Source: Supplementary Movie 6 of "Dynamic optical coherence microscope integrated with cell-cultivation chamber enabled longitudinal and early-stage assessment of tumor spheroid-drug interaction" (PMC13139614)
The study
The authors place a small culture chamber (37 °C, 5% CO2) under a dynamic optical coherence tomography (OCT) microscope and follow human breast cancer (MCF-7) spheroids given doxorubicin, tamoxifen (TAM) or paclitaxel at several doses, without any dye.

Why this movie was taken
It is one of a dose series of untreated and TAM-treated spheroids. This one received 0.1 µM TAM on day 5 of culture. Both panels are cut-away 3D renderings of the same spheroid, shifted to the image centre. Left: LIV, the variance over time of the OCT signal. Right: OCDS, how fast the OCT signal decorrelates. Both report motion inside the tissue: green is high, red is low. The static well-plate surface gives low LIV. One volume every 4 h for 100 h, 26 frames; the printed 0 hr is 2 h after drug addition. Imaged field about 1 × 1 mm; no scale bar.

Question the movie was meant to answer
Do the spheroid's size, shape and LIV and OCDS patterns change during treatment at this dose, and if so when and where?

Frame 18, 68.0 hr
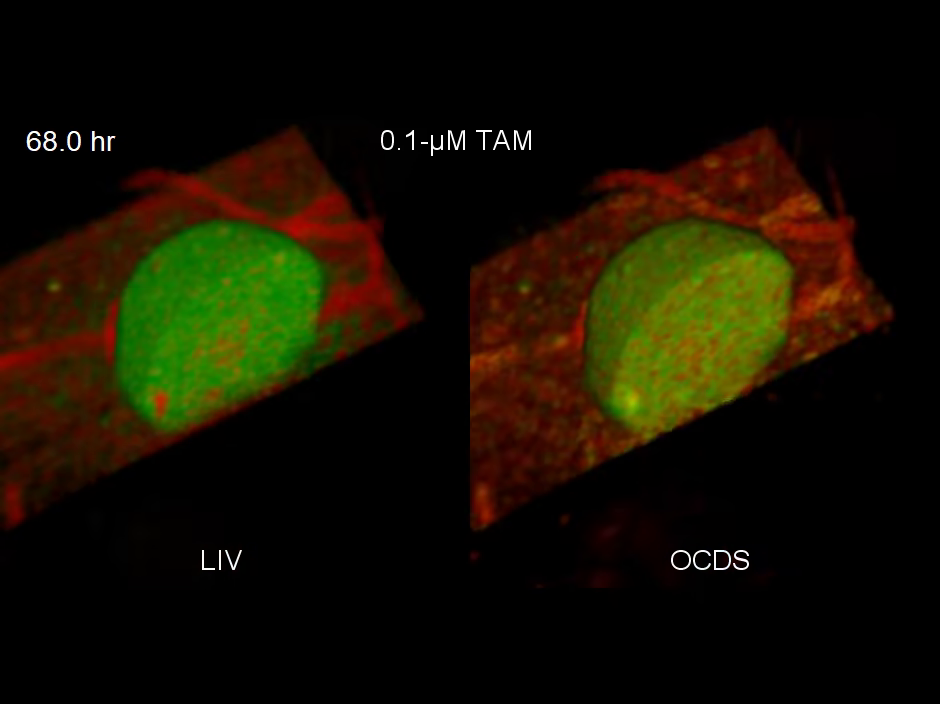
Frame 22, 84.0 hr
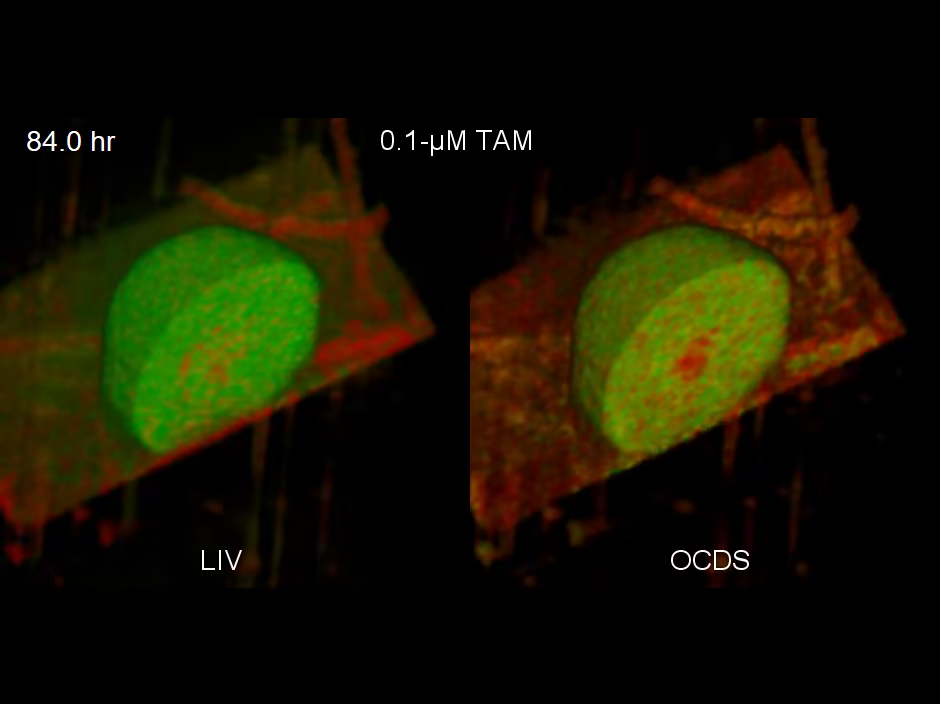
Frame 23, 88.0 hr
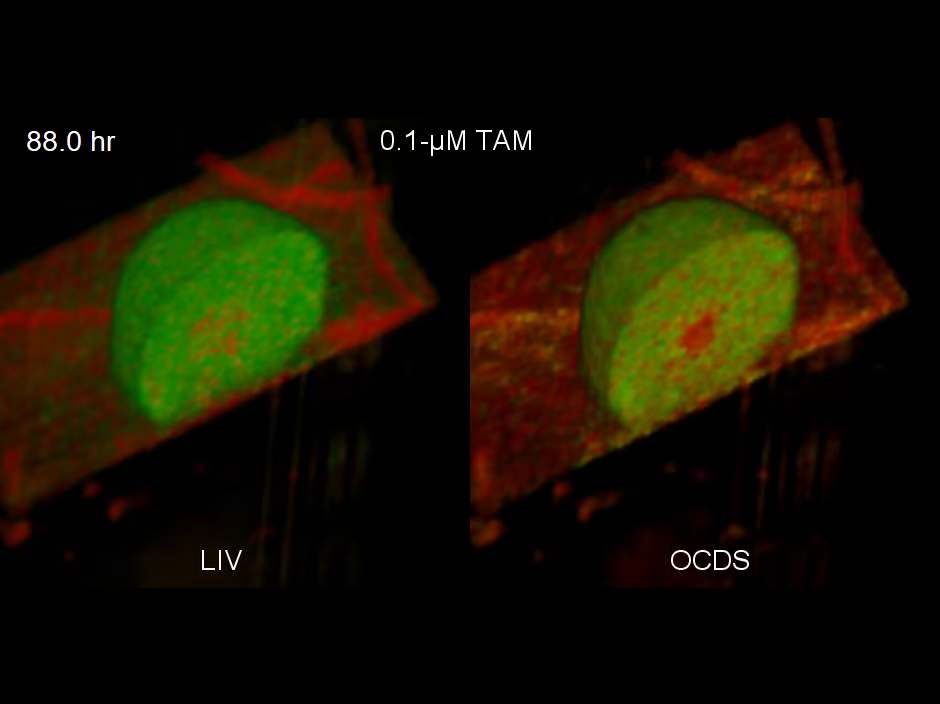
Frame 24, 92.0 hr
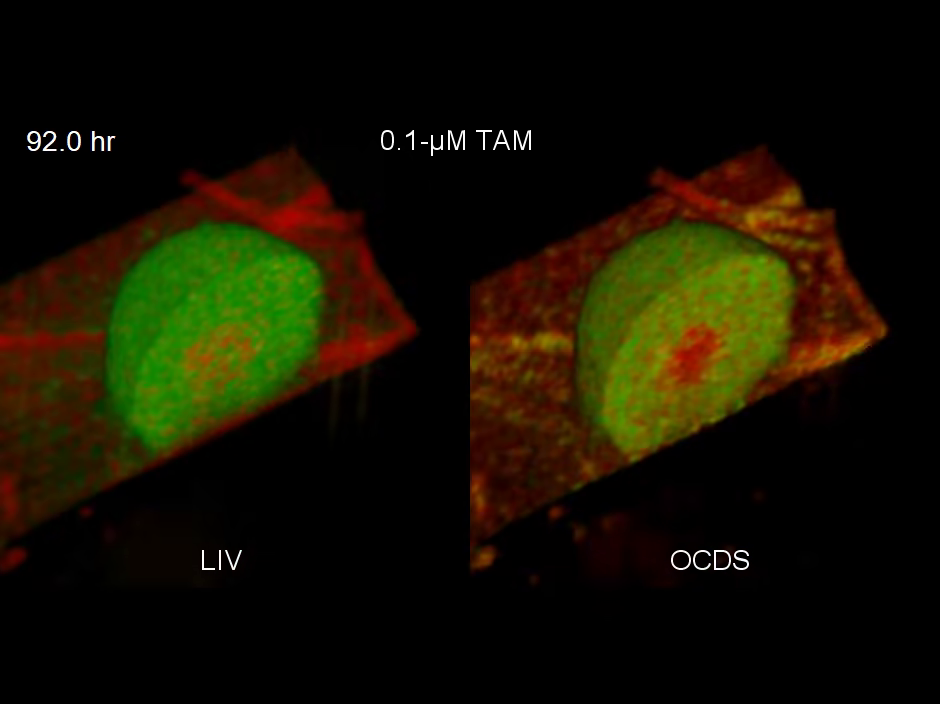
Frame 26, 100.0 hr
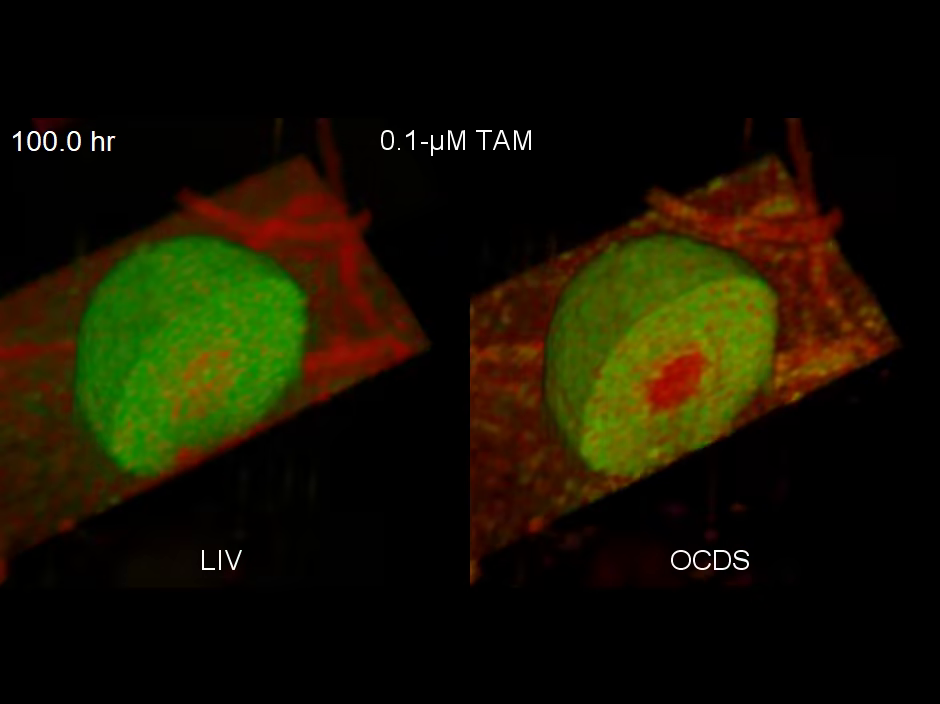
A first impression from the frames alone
An effective dose may show as the absence of a slow core. Seen here: the 0.1 µM spheroid widens by roughly 35-40% and forms a core. From the series notes, the untreated one does the same, whereas the 1 and 10 µM spheroids widen only about 20-25% and show no core by 100 h. Inference: growth restraint or lower oxygen demand at higher dose may postpone central slowdown, so uniformly high LIV and OCDS could mark a drug response rather than resistance. That reverses the simple reading of low motion as drug damage. There is one spheroid per dose.

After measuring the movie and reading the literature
Tamoxifen-slowed spheroids lack a slow core
In the two spheroids shown per dose, breast cancer spheroids given 1 or 10 µM tamoxifen grew less and showed no clear slow centre by 100 h, unlike the untreated and 0.1 µM ones; smaller size alone could explain the missing centre, and in a second batch 10 µM tamoxifen ended in widespread slow tissue.

What was not tested comes first: no replicate-level core volumes, oxygen, EdU or death markers are available, so cause is inferred. Large avascular spheroids starve at the centre (established knowledge); a slow core is the expected fate of a growing one. Is its absence under tamoxifen a drug sign, or just a smaller spheroid?

The split is real but rests on two spheroids per dose: cores in 2 of 2 at 0 and at 0.1 µM, 0 of 2 at 1 µM, and 0 of 2 clear at 10 µM, with a small red dot in one 10 µM slice. Core area at 100 h is 2805, 3476, 0 and 0 px. A control from another series also forms a late core. The quoted sizes are wrong: the long axis grows about 57, 61, 40-50 and 35% from control to 10 µM.

Size goes most of the way. The control core starts at about 72 h, at a group volume near 53. The 1 µM group only reaches that at 100 h, and 10 µM stops at 41 (by eye). At equal volume, 1 µM has the control's low-LIV volume (3.4 vs 3.4) and slightly more low-OCDS volume (10.9 vs 9.7). Against this, 0.1 µM had focal cores at a slightly smaller volume than 1 µM at 100 h.

One residual remains at 10 µM, in OCDS only: low-OCDS volume 3.0 against 7.2 at equal control volume, with mean OCDS rising. Low-LIV volume at 100 h is as size predicts (1.9 vs 2.1). OCDS was already higher at 0 h, and the matched control is 50 h younger, so the drug is a likely but unproven cause.

The proposed reversal is fair as a caution: growth was restrained while motion stayed high, so high motion is no proof of ineffectiveness, as the paper's wording on viability might suggest. One 1 µM DOX spheroid also lost most of its early core as growth stopped. It fails as a rule. In Study-2 (n=3), 10 µM tamoxifen starts with high OCDS, then motion falls and slow tissue spreads; 10 µM DOX and PTX restrict growth with more slow tissue.

The nearest paper opened, from the same group, found cores at 1 µM tamoxifen over six days and core loss under PTX and DOX alongside cell death. So a missing core can mean small size, growth restraint or destroyed structure. The source shows the images and plots the dose-dependent low-LIV volume; every figure of this tamoxifen series was opened. I found no volume-matched comparison in the passages read. Score: low.

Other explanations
1. Lower oxygen demand per cell postpones the core. For: OCDS low volume at 10 µM stays flat near 3. Against: not needed for the visible core at either dose; no oxygen or EdU data. About 25% as a contributor at 10 µM.
2. TAM did not affect viability or dynamics (the authors' reading). For: mean LIV shows no dose difference at 100 h (Fig. 6b-II), and 1 µM mean OCDS equals control. Against: LIV-LDV, mean OCDS and OCDS-LDV differ ( at 12 and 100 h), driven for OCDS by 10 µM. Viability itself is unmeasured here. About 25% for 'no effect on dynamics' at 1 µM beyond growth; about 15% at 10 µM.
3. Starting-size or shape difference. For: the 1 µM spheroid has a long, low cut face. Against: no significant volume difference at 0 h (Fig. 6a-II), and the split repeats in the second spheroid per dose. About 10%.
4. Cut plane misses the core. Against: central en face slices of Fig. S2 agree, with a small dot at 10 µM. Below 5% at 1 µM; at 10 µM a small beginning core is plausible.

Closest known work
Nearest opened: PMC10858208 (keyword passages; same group, 2024). Same cell line, drugs and doses at days 1, 3, 6; low LIV/OCDS centre matches dead cells in fluorescence. 0.1 and 1 µM TAM look like control, with clear OCDS cores; only 10 µM departs. That speaks against 1 µM preventing cores. It also reports cores disappearing by day 6 under PTX (1, 10 µM) and DOX (0.1, 1 µM), alongside more dead cells, so core loss under drug is already described.
PMC13139614 (source, opened): same data, plotted against time, not volume.
Not opened, abstracts in search results only: PMC8741212, PMC8786869, PMC7455028 (size-dependent spheroid structure and necrosis); PMC11067257 (OXPHOS inhibitors alleviate hypoxia).
Left as new: only the volume-matched comparison of published curves, made by eye, and its OCDS residual at 10 µM.

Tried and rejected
Cut-face segmentation by Otsu brightness: breaks when cores form. First green threshold without hull: lost the dome. PTX-control silhouettes in some late frames including 100 h: failed, core there is by eye. 'No core means a drug effect beyond size': not supported at 1 µM, where low-motion volumes are at or above the control's size curve, nor for the visible core at 10 µM, which is below the control's onset volume. 'High motion marks efficacy' as a rule: rejected on Study-2 TAM, 10 µM DOX and 10 µM PTX.

